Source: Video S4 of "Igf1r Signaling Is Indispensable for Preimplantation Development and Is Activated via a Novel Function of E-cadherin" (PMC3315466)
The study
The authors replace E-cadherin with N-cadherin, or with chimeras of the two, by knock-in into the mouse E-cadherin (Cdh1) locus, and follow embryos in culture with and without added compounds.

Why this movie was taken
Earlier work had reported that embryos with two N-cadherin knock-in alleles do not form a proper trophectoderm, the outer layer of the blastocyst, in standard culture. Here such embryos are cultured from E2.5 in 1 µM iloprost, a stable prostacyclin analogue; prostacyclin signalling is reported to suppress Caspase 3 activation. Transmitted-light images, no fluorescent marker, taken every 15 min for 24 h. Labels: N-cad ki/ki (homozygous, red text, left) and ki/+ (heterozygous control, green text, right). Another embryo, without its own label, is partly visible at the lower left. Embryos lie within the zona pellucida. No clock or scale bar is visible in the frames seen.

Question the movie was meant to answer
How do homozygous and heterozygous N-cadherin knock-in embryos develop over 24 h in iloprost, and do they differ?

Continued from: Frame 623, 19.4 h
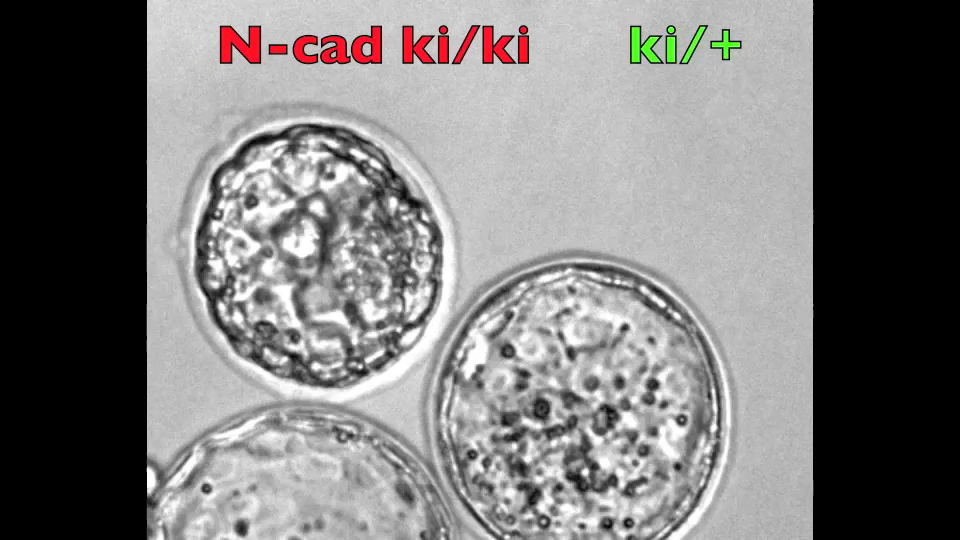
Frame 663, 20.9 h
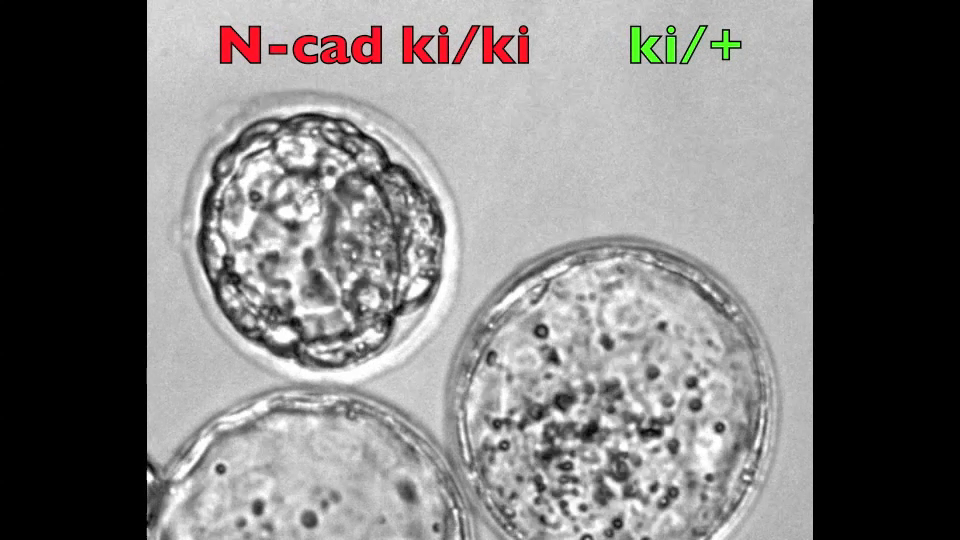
The homozygote's leak continues, then its trophectoderm reseals and starts to refill, its third recovery. The embryo's height falls by another tenth or so by 19.8 h, so the loss reported at 19.4 h was still in progress and ended up larger than the heterozygote's. Its outer cells round into lobes but stay joined, and size barely changes until 20.4 h. By 20.9 h most of that further loss is regained, as expected if ion pumping again outpaces leakage.

At 20.6 h a compact, lens-shaped granular mass stands out, with one border facing the cavity and another separating it from bulging outer cells. This is the clearest sign yet of an inner cell mass beneath polar trophectoderm, although markers would be needed to confirm fate.

The heterozygote grows steadily, by about a tenth in diameter or a third in volume. Its zona widens with it, so the blastocoel is now stretching this shell, while the homozygote still lies loosely within its own.

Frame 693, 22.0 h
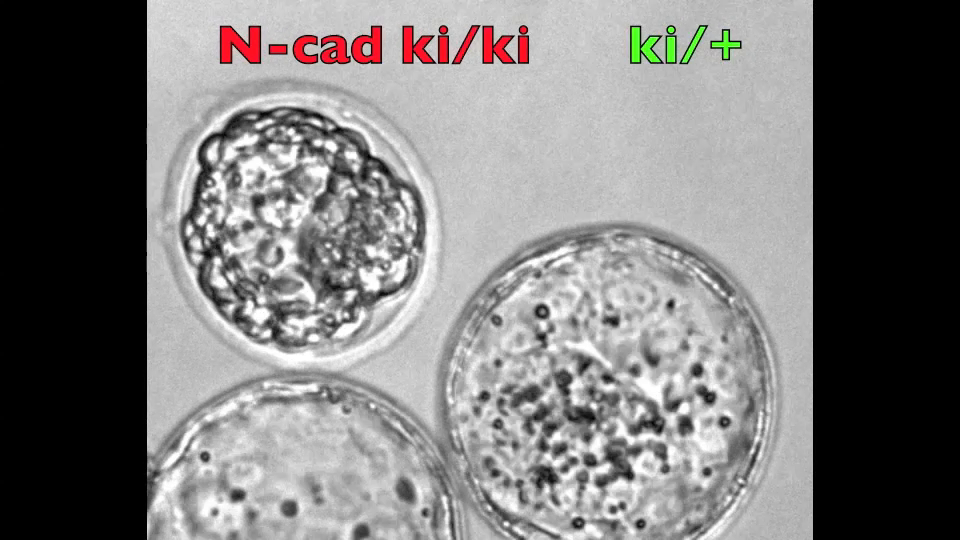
The homozygote's trophectoderm leaks a fourth time, before regaining the size it had near 18.7 h. It barely grows until 21.4 h and stays taut through 21.6 h. By 21.8 h its outer cells have recoiled into lobes, notches have deepened and its height has dropped about 5%. It shrinks little more by 22.0 h, so the loss is partial and the cells stay joined. Leaking at this smaller size suggests an imperfectly repaired junction rather than overstretching alone. The intervals between its main losses are shortening (9.4, 15.0, 19.4, 21.8 h), but so have the heterozygote's (0.6, 12.1, 18.2 h), so this need not be a mark of genotype. A contraction of the outer cells could also have expelled fluid.

The sharp border between the presumed inner cell mass and polar trophectoderm is lost as tension falls, probably because the thickened cells overlap it. The granular mass remains together, still facing a reduced cavity.

The heterozygote holds its volume against its widened zona. Both embryos cavitate, leak and repair in iloprost. The clearer difference now is that the control re-expands beyond its earlier size between leaks, while the homozygote has not since 19.4 h, though this is a single pair.

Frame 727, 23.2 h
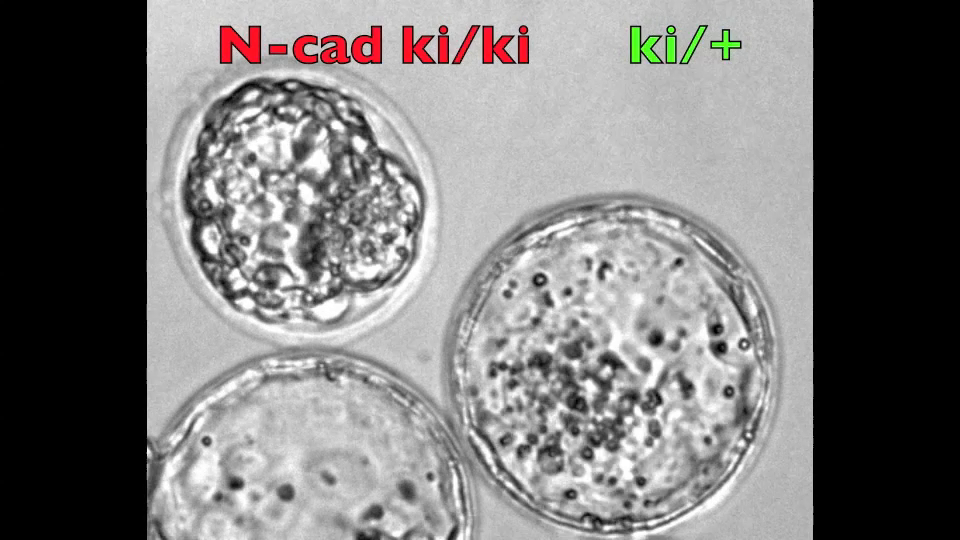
The homozygote's trophectoderm has stopped losing fluid but does not reinflate: embryo size changes by only a few percent from 22.0 to 23.2 h, and the outer cells stay thick and lobed. Pumping and leakage therefore probably balance, or the breach is only partly sealed. Its first recovery took about 2.5 h, so this pause does not yet mean failure. The presumed inner cell mass, with its overlying cells, becomes a more distinct lobe as the notch beside it deepens from 22.6 h, and a dark border faces the reduced cavity at 22.8 h. With little pressure to round the embryo, tension within these cells probably sets its shape.

The heterozygote also loses a little fluid. Between 22.6 and 22.8 h its diameter drops by about 3–4%, roughly a tenth of its volume, and lens-shaped thickenings appear in its outer layer and persist, as expected for a small leak. It remains well expanded, so the homozygote ends this interval as a coherent, partly deflated blastocyst beside a much larger control.

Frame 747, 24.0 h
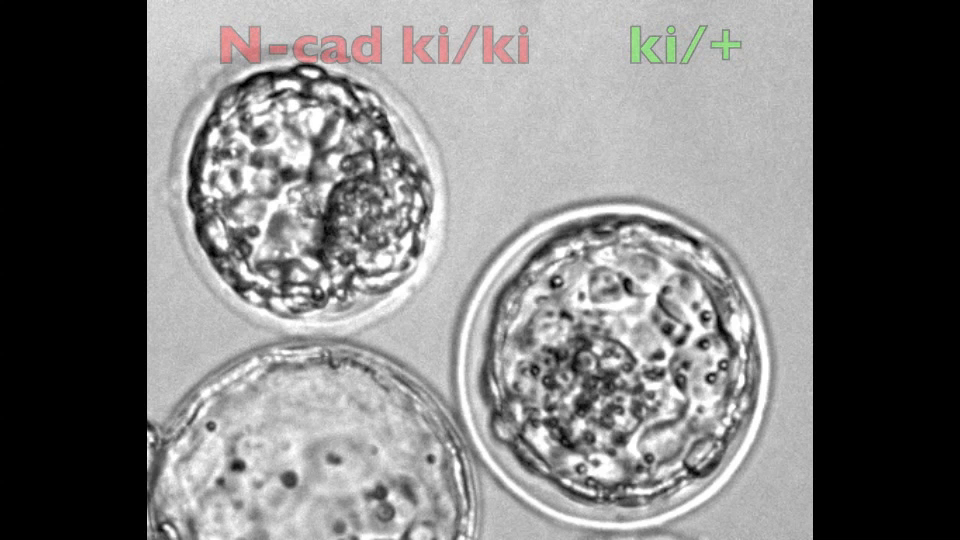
The heterozygote ends the movie with another abrupt leak, while the homozygote's trophectoderm begins a modest recovery. The heterozygote stays full-size through 23.9 h. By 24.0 h its diameter has dropped by about a tenth or slightly more, roughly a third of its volume. Its outer cells thicken, and the stretched zona recoils a little and looks thicker as the embryo pulls away, showing how much blastocoel pressure was loading that shell. Clear-edged outlines enlarge in the cavity wall from 23.5 h, perhaps trophectoderm cells changing shape before the breach.

The homozygote swells by only a few percent, but its notch shallows and its contour rounds, so pumping probably now slightly outpaces leakage. By 24.0 h the compact, presumed inner cell mass again has a sharp border facing the cavity.

In iloprost, therefore, this homozygote cavitates later, stays smaller and deflates repeatedly, yet keeps repairing its epithelium. The control's sharp leaks weaken any claim of genotype-specific leakiness, and without an untreated homozygote the movie cannot show that iloprost rescued it.

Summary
Outer cells of the mouse embryo seal together through cadherin-based and tight junctions. They pump ions inward, water follows, and the blastocoel inflates against the zona; none of these molecules is labelled here. The heterozygote had already cavitated at 0 h. It collapsed at 0.6 h and nearly refilled by 4.9 h. It leaked again at about 12.1 and 18.2 h, stretched its zona, lost a little fluid at 22.7 h, and shrank abruptly at 24.0 h.

The homozygote began as a scalloped, morula-like mass. Its cells packed more tightly by 4.9 h, trapped fluid in separate pockets at 5.4–6.4 h, and formed a dominant blastocoel by 8.2 h. This cavity collapsed at 9.4 h and was rebuilt by 11.9 h. Further main losses came at about 15.0, 19.4 and 21.8 h, with small slips at 8.6 and 19.0 h. The cells stayed joined, and each loss was followed by stabilisation or at least partial refilling. By 24.0 h a thick-walled, partly deflated blastocyst held a compact granular mass, probably the inner cell mass.

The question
The movie answers partly. Both embryos form blastocysts in iloprost, and they differ: the homozygote cavitates at least 5 h later (0.0 and 5.4 h), comes close to the heterozygote in size at 13–14 h, partly because the heterozygote has just leaked, then falls behind from 16.4 h. Its trophectoderm holds fluid and repairs leaks, so by shape and function it forms an epithelium, although trophectoderm identity was not tested. Hours assume the stated 24 h; about 129 distinct images at 15 min each would span about 32 h, which would stretch every interval but not the order.

Greater leakiness is not established: the heterozygote loses fluid about as often, and each genotype is represented by one labelled embryo. What differs late on is recovery, since the heterozygote outgrows its earlier size between leaks and the homozygote does not after 19.4 h. Companion movies help. An E-cadherin-null embryo in iloprost (Video S5) never forms a cavity, so N-cadherin probably matters beyond leftover maternal protein. An N-cadherin homozygote in Igf1 (Video S8) also cavitates after its wild-type control. Without an untreated N-cadherin homozygote, or a Caspase 3 readout, the movie cannot show that iloprost caused this outcome or by what route.

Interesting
1. Fluid losses come closer together in both embryos (homozygote 9.4, 15.0, 19.4, 21.8 h; heterozygote 0.6, 12.1, 18.2, 22.7, 24.0 h). Rising tension, cell division, imperfect repair or contraction could each contribute. The timing is clear; the cause is uncertain and need not depend on genotype. Live junction and myosin reporters, a fluorescent tracer in the medium and many embryos would separate these.

2. Fluid first collects in at least two pockets before one cavity dominates (5.6–8.2 h). In other work, pressurised fluid opens many small spaces at cell contacts that coarsen into one blastocoel [PMC10656516]; the pockets here may be a large version of that, or may reflect patchy sealing. I am fairly sure of the pockets but not of fusion. Three-dimensional imaging with membrane and fluid markers would test it, including in heterozygotes filmed before cavitation.

3. The heterozygote visibly widens its zona, which recoils slightly at 24.0 h; the homozygote ends loose within its own. Sustained pressure may differ, limiting expansion and perhaps hatching. I am confident of the widening, less so of the cause. Direct pressure measurement, zona stiffness tests and longer culture would help.

